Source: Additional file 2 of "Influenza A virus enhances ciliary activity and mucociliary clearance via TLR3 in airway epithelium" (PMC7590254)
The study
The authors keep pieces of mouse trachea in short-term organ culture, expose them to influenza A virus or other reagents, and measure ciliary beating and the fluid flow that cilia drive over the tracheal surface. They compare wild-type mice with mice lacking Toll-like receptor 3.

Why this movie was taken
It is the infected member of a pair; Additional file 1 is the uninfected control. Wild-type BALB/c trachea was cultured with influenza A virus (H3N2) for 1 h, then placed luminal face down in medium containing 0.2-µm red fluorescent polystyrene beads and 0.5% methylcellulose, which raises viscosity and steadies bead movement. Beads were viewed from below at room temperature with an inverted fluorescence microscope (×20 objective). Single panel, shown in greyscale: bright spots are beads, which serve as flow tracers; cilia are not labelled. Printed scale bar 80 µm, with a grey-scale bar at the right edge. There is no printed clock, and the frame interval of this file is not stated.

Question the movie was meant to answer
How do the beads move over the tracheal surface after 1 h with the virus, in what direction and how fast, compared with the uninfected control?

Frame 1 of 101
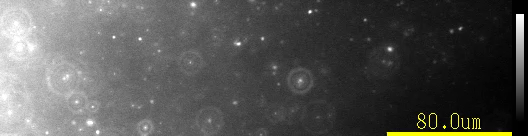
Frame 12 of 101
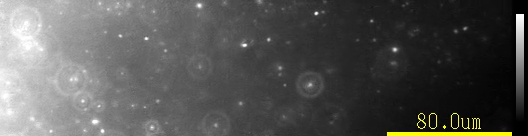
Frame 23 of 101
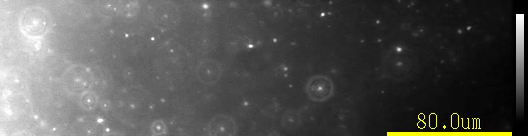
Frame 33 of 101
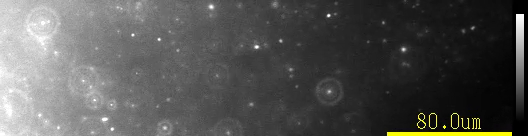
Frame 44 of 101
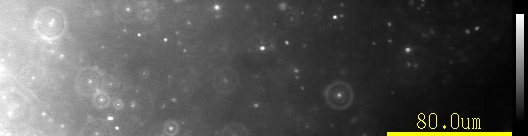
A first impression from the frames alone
Speed and direction are coupled: flow direction rotates by roughly 60-70° from the slowest to the fastest tracers, as if two differently directed flows were superimposed. Seen (approximate positions read from the contact sheets): the slowest tracers lean about 30-40° away from the scale-bar edge. Slow compact beads lean about 10-20° the same way, mid-speed beads run nearly straight, and the two fastest ringed beads lean about 17° and 28° toward the scale-bar edge. Plotted as velocity vectors, these fall roughly along a line or shallow curve that does not point back to zero velocity. Established: a thin viscous layer sheared in one direction past a still wall gives velocities of different size but the same direction. Inference: at least two drives with different directions seem to be present, for example ciliary shear plus a background or return flow in the tissue-to-glass gap, or ciliary patches with different stroke axes. If so, the ciliary stroke axis may be closer to the direction of velocity change than to the mean bead direction. Averaging bead speed over the field would then mix the two and could distort an infected-versus-control comparison. Dim-side beads, slow but nearly straight, fit the line less well, so position also matters.

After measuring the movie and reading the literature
Fast and slow beads cross at different angles
In one movie of infected mouse trachea, faster beads move in a direction turned from that of slower beads in nearly the same place, perhaps because flow direction differs with distance from the cilia, which the movie cannot prove.

The tests that would settle the cause, a calibrated z-stack, arrested cilia and stroke direction in the same field, cannot be run on this file. The one control movie does not show the effect. What follows is therefore a firm description of one field and an untested mechanism.

Beads carried over this infected explant do not share one direction. The nine slowest of 173 tracked beads head on average 25 degrees away from the scale-bar edge, the nine fastest 21 degrees toward it. The first reader's 60-70 degrees describes extremes. Half or more of the contrast is geography, since streams curve across the field; within a column the turn is 8 to 28 degrees. Yet it survives at fixed position: in 35 of 37 non-overlapping neighbour pairs with clearly different speeds the faster bead is turned the same way, and in 52 of 76 pairs without that selection. One of 13 local boxes goes the other way. Tracks are steady and crossings are visible without tracking.

Steady crossing paths mean that beads at different depths follow different courses, unless the tissue is drifting. Focus supports depth: 25 of 31 ringed beads are both faster and more turned than their place predicts. But 7 of the 18 fastest beads have no ring, and the coupling persists among non-ringed beads, so focus is an incomplete marker. That the fast layer lies next to the cilia, and that the 37-degree axis of velocity change is near the stroke, are inferences.

The reader's 'two superimposed flows' is partly supported. Local velocity lines mostly miss zero, and one subtracted vector reduces lateral scatter, but that vector is poorly fixed. Drift of the loose tissue plus ordinary shear is the main rival; the slowest beads do not move as a rigid body, though they need not mark the tissue. Beads lie 0.5-2 mm above the dish bottom, so no thin glass gap is involved.

In the uninfected movie 30 of 60 disjoint pairs agree, which is chance, and neighbourhoods lean the opposite way, 89 of 126. Its beads move much less per frame, so neither a virus effect nor its absence follows.

The paper analyses speed only, but its Fig. 1a infected panel is this movie, mirrored and cropped, and shows a steep fast trace among shallower slow ones; 3 of 3 held-out traces match. The nearest work opened simulates patchy cilia with three-dimensional flow. What is left as new is the measured turn of direction with speed in this single field.

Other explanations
1. Drift of the loose tissue or medium added to one-directional ciliary shear (25%). For: the uniform-vector fit; no clearly stationary beads here, unlike the control. Against: the 26 slowest local beads do not fit a rigid translation (rms residual 0.088 px/frame) or translation plus rotation (0.078), against track noise near 0.02. But the slowest beads visible need not mark the tissue, so drift with additional flow is not excluded.
2. In-plane patches with different stroke axes, mixed within 25 px without depth dependence (6%). Against: two steady directions cross at the same xy, which one plane of steady flow cannot give.
3. Pooling of different places with locally parallel flow (3%). Against: 35 of 37 disjoint pairs. It still supplies part of the pooled range.
4. Tracking or optical artefact (3%). Against: crossings visible without tracking and in the authors' Fig. 1a. The four-frame brightness rhythm affects all beads alike.
5. Flow changing in time (under 3%). Against: straight, steady tracks.

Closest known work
Nearest opened: PMC12779159 (passages opened), a 3D simulation of patchy cilia with swirls, height-dependent speed and vertical mixing. Same: patchy cilia make flow local and three-dimensional. Left as new: a measured turn of direction with speed in one tracheal explant field.
PMC8008965 (passages opened): bead direction and its spread in mouse trachea, wild type well coordinated; not related to speed or depth there.
PMC5678121 (passages opened): OCT bead tracking in Xenopus and mouse trachea, tracheal beads within 100-150 um of the surface; no turning of in-plane direction with height in those passages.
PMC5510807 (passages opened): micro-beads near nasal cilia, shear stress; no rotation seen.
PMC11870595 (passages opened; abstract): lateral mosaic of microflows in brain ventricle.
PMC9080152 (passages opened): same group's assay, speed from bead tracking.
PMC4980428 and PMC7200650: listings only, not opened.

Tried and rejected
- First ring detector called 129 of 173 beads ringed by picking up neighbours and gave a weak opposite trend (radius vs speed rho -0.24, vs angle -0.21); discarded after viewing the gallery for a time-median, azimuth-complete ring test. The choice was made after seeing results.
- Overlapping pair count (95% of 165) replaced by disjoint pairs, 35 of 37.
- A unique second flow vector: not identifiable.
- Rigid drift as explanation of the slowest beads: poor fit.
- Spatial pooling alone and time-varying flow: rejected.
- Infected-versus-control speed from these files: not used; frame intervals are not stated.
- Ten searches found no report of speed-direction coupling over airway cilia; subscription papers were out of reach.

